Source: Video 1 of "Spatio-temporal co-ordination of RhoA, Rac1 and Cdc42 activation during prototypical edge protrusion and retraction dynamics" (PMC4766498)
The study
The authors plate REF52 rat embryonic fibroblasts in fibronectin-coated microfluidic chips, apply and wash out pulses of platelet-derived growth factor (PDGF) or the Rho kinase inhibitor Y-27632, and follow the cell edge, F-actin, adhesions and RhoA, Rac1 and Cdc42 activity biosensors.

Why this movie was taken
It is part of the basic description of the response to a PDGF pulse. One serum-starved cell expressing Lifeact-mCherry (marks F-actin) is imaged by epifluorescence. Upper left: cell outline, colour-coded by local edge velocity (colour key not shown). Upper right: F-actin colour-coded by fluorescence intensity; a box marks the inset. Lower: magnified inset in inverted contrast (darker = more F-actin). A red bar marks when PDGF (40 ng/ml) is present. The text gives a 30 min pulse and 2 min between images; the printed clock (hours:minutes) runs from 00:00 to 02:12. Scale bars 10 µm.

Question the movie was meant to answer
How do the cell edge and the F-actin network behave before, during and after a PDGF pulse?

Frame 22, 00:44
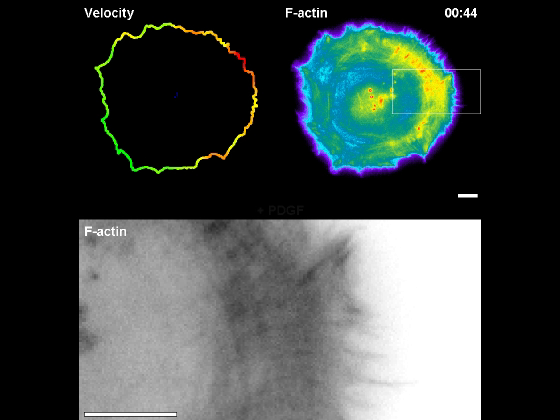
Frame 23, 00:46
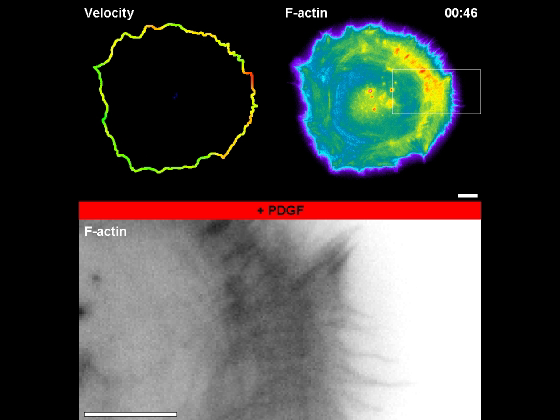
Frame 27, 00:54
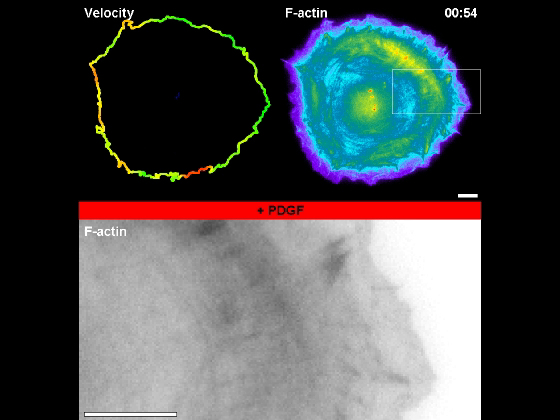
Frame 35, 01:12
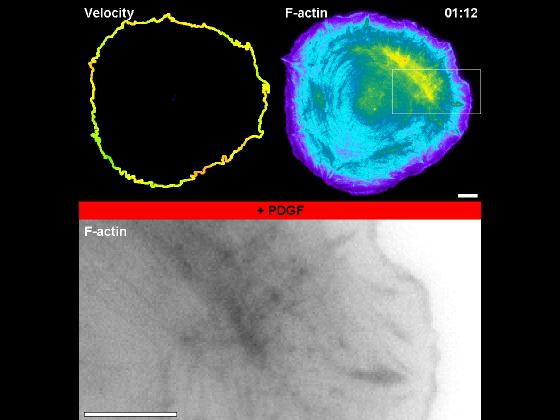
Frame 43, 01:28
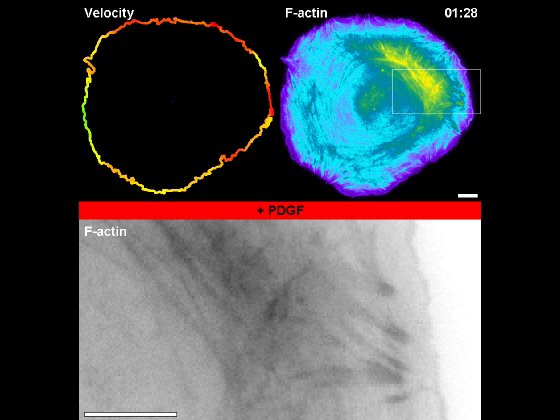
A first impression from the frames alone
F-actin puncta vanish as the PDGF sheet spreads and return after washout, reciprocal to the lamellipodium. Frames: bright puncta turn over in the centre throughout the unstimulated period. They thin out between 00:46 and 00:56 as the peripheral sheet spreads, are almost absent for most of the pulse, and return from about 01:50-01:54 once the sheet is receding. Established knowledge: actin networks can compete for monomer and Arp2/3. Inference: the sheet may starve an internal Arp2/3-dependent population, or PDGF may change membrane traffic so that actin-coated vesicles disappear. The notes record the loss and the return separately but do not treat them as one reversible switch.

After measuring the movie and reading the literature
Inner actin dots vanish with PDGF, sometimes
In two of four testable fibroblasts, bright dots of actin in the cell centre disappeared for most of an hour around a growth factor pulse and came back after it was washed out, but in the other two they stayed although the cells spread clearly; the cause is untested.

Unstimulated REF52 cells carry bright Lifeact dots near the nucleus that form and fade over minutes. The first reader saw them vanish in Movie S1 as PDGF drives the edge outward, return after washout, and proposed that the lamellipodium starves them.

What decides this is missing: an untreated cell filmed as long, a z-stack, an endosome or Arp2/3 marker, and a Rac1 or Arp2/3 perturbation. None can be run from these files, so cause and mechanism are untested.

The disappearance itself is real in S1. Spot counts fall from 8.0 to 0.5 during the later pulse and recover to 4.5; the grey inset gives 3.4, 0.1 and 8.2. Puncta pasted at their original relative contrast into pulse frames are detected (7-11 against 0-1), and fine ventral lines stay sharp, so dimming and ventral defocus do not explain it. But the count was already falling before the red bar (11 to 4), and the returning puncta look smaller and more scattered.

Loss and return occur in two of four testable PDGF cells. In the RhoA-sensor cell (S5) clusters shrink in place at 00:50-00:56 and return after washout, with arcs sharp. In the Rac1-sensor (S6) and Cdc42-sensor (S7) cells puncta persist, apart from a passing dip in S6; in S7 they decline after washout instead. In S3, half a cell, they go before the pulse.

The starvation idea is not supported. S1 alone fits it: count and area are anticorrelated (-0.72), and puncta go and return at the same area. S6 and S7 spread without losing puncta. In S5 puncta remain while the sheet expands and return while a new one grows; the correlation is near zero. In one cell spread by Y-27632 (S2) puncta rise from 4.0 to 10.2, which argues against flattening too, though ROCK inhibition is not a clean test of Arp2/3 competition.

The most likely account is suppression by PDGF signalling or trafficking in some cells, on a background of large spontaneous swings. Coincidence remains a serious rival, and a change in puncta height is open. Whether they are endosomal actin or ventral spots is unknown.

I found no mention in the source text by keyword. Figs 1 and 4 show the change without comment; Figs 2, 3, 5 and 6 were not opened. The nearest paper opened describes edge-independent ventral F-actin spots (PMC3206032). Six searches found no report of reversible loss with PDGF. This is an unreported, inconsistent side observation.

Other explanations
1. Competition with the lamellipodium (first reader): about 0.13. For: S1 only, correlation -0.72 and loss and return at the same area. Against: S6 and S7 spread and keep puncta (correlation of count with area +0.26 and +0.32). In S5 cell area grows 37,200 to 48,100 px from 00:40 to 00:52 while blob area goes from 217 to 332 px (peak 408), and puncta return while a new sheet grows (01:48-01:54); correlation -0.02 (count), -0.18 (blob area). In S2 inset area rises about 44,700 to 63,600 px and puncta from 4.0 to 10.2 (late pulse; my averages of the a check series); but the inset is fixed, ROCK inhibition changes much else, and puncta stay high after washout (up to 19). S2 argues against spreading or flattening as a general cause, not strictly against Arp2/3 competition.
2. Spontaneous fluctuation falling on the pulse: about 0.27. For: 2 of 4; S1 falls before the bar; S3 puncta visible at frames 9-13 are gone by frame 20; S5 baseline swings. Against: similar timing in both positives (gone about 10 min after the bar) and return after washout in both.
3. Puncta leave the focal plane: about 0.15. For: single-plane epifluorescence, height unknown. Against: ventral sharpness kept in S1, arcs sharp in S5 throughout the loss, laser autofocus, puncta persist in spread cells S2, S6, S7. S5 frames 4-8 are less sharp (0.012-0.017), so its early baseline counts are unreliable.
4. Bleaching, dimming or display scaling: about 0.03; injection test and return speak against it.
5. Calcium-mediated actin reset: about 0.02; abstract says reversed in minutes, here about 55 min.

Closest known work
PMC3206032 (opened, excerpts only) is the nearest: spontaneous F-actin spots and waves at the ventral surface, independent of the cell edge, Arp2/3-mediated, in U2OS, other mammalian lines and primary mouse embryonic fibroblasts on fibronectin. Same: transient F-actin spots away from the edge. Different: TIRF, ventral; my search for PDGF returned no passage. Left as new: reversible loss during a PDGF pulse in 2 of 4 cells, with persistence during Y-27632 spreading in 1 cell. Not opened, abstracts only: PMC5140269 (calcium-mediated actin reset, reversed in minutes), PMC3380866 (WASH and branched actin on endosomes; possible identity), PMC5469940 (F-actin accumulates on endosomes after MYO6 loss), PMC4370635 (EGF and ventral F-actin rosettes, the opposite direction), PMC3737202 (PDGF dorsal ruffles, a different structure).

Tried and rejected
A first, permissive detector gave no change in S1 (14.5, 15.9, 35.1), against my reading; its overlay marked empty places and fibre crossings, so I replaced it with an isotropy test and higher threshold, checked by overlay and injection. The threshold was therefore chosen after seeing the data. The new detector misses large clusters in S5 (0.8, 0.1, 3.2), so blob area and direct viewing were used there. Blob area is imperfect: in S5 it reads 192-279 px at 01:32-01:44 with no clear puncta visible (probably arc texture). S6 shows a passing dip (237 px at 00:30 to about 110-120 px five or six frames later, then 150-190 px), so a weak transient effect there is not excluded. S6 and S7 hold many faint spots of which only the brightest are counted; frames agree that puncta persist. S3 counts 1.4, 1.4, 0.5. An early sharpness measure failed numerically. Movies S4 and S8-S10 not opened (limit of five).

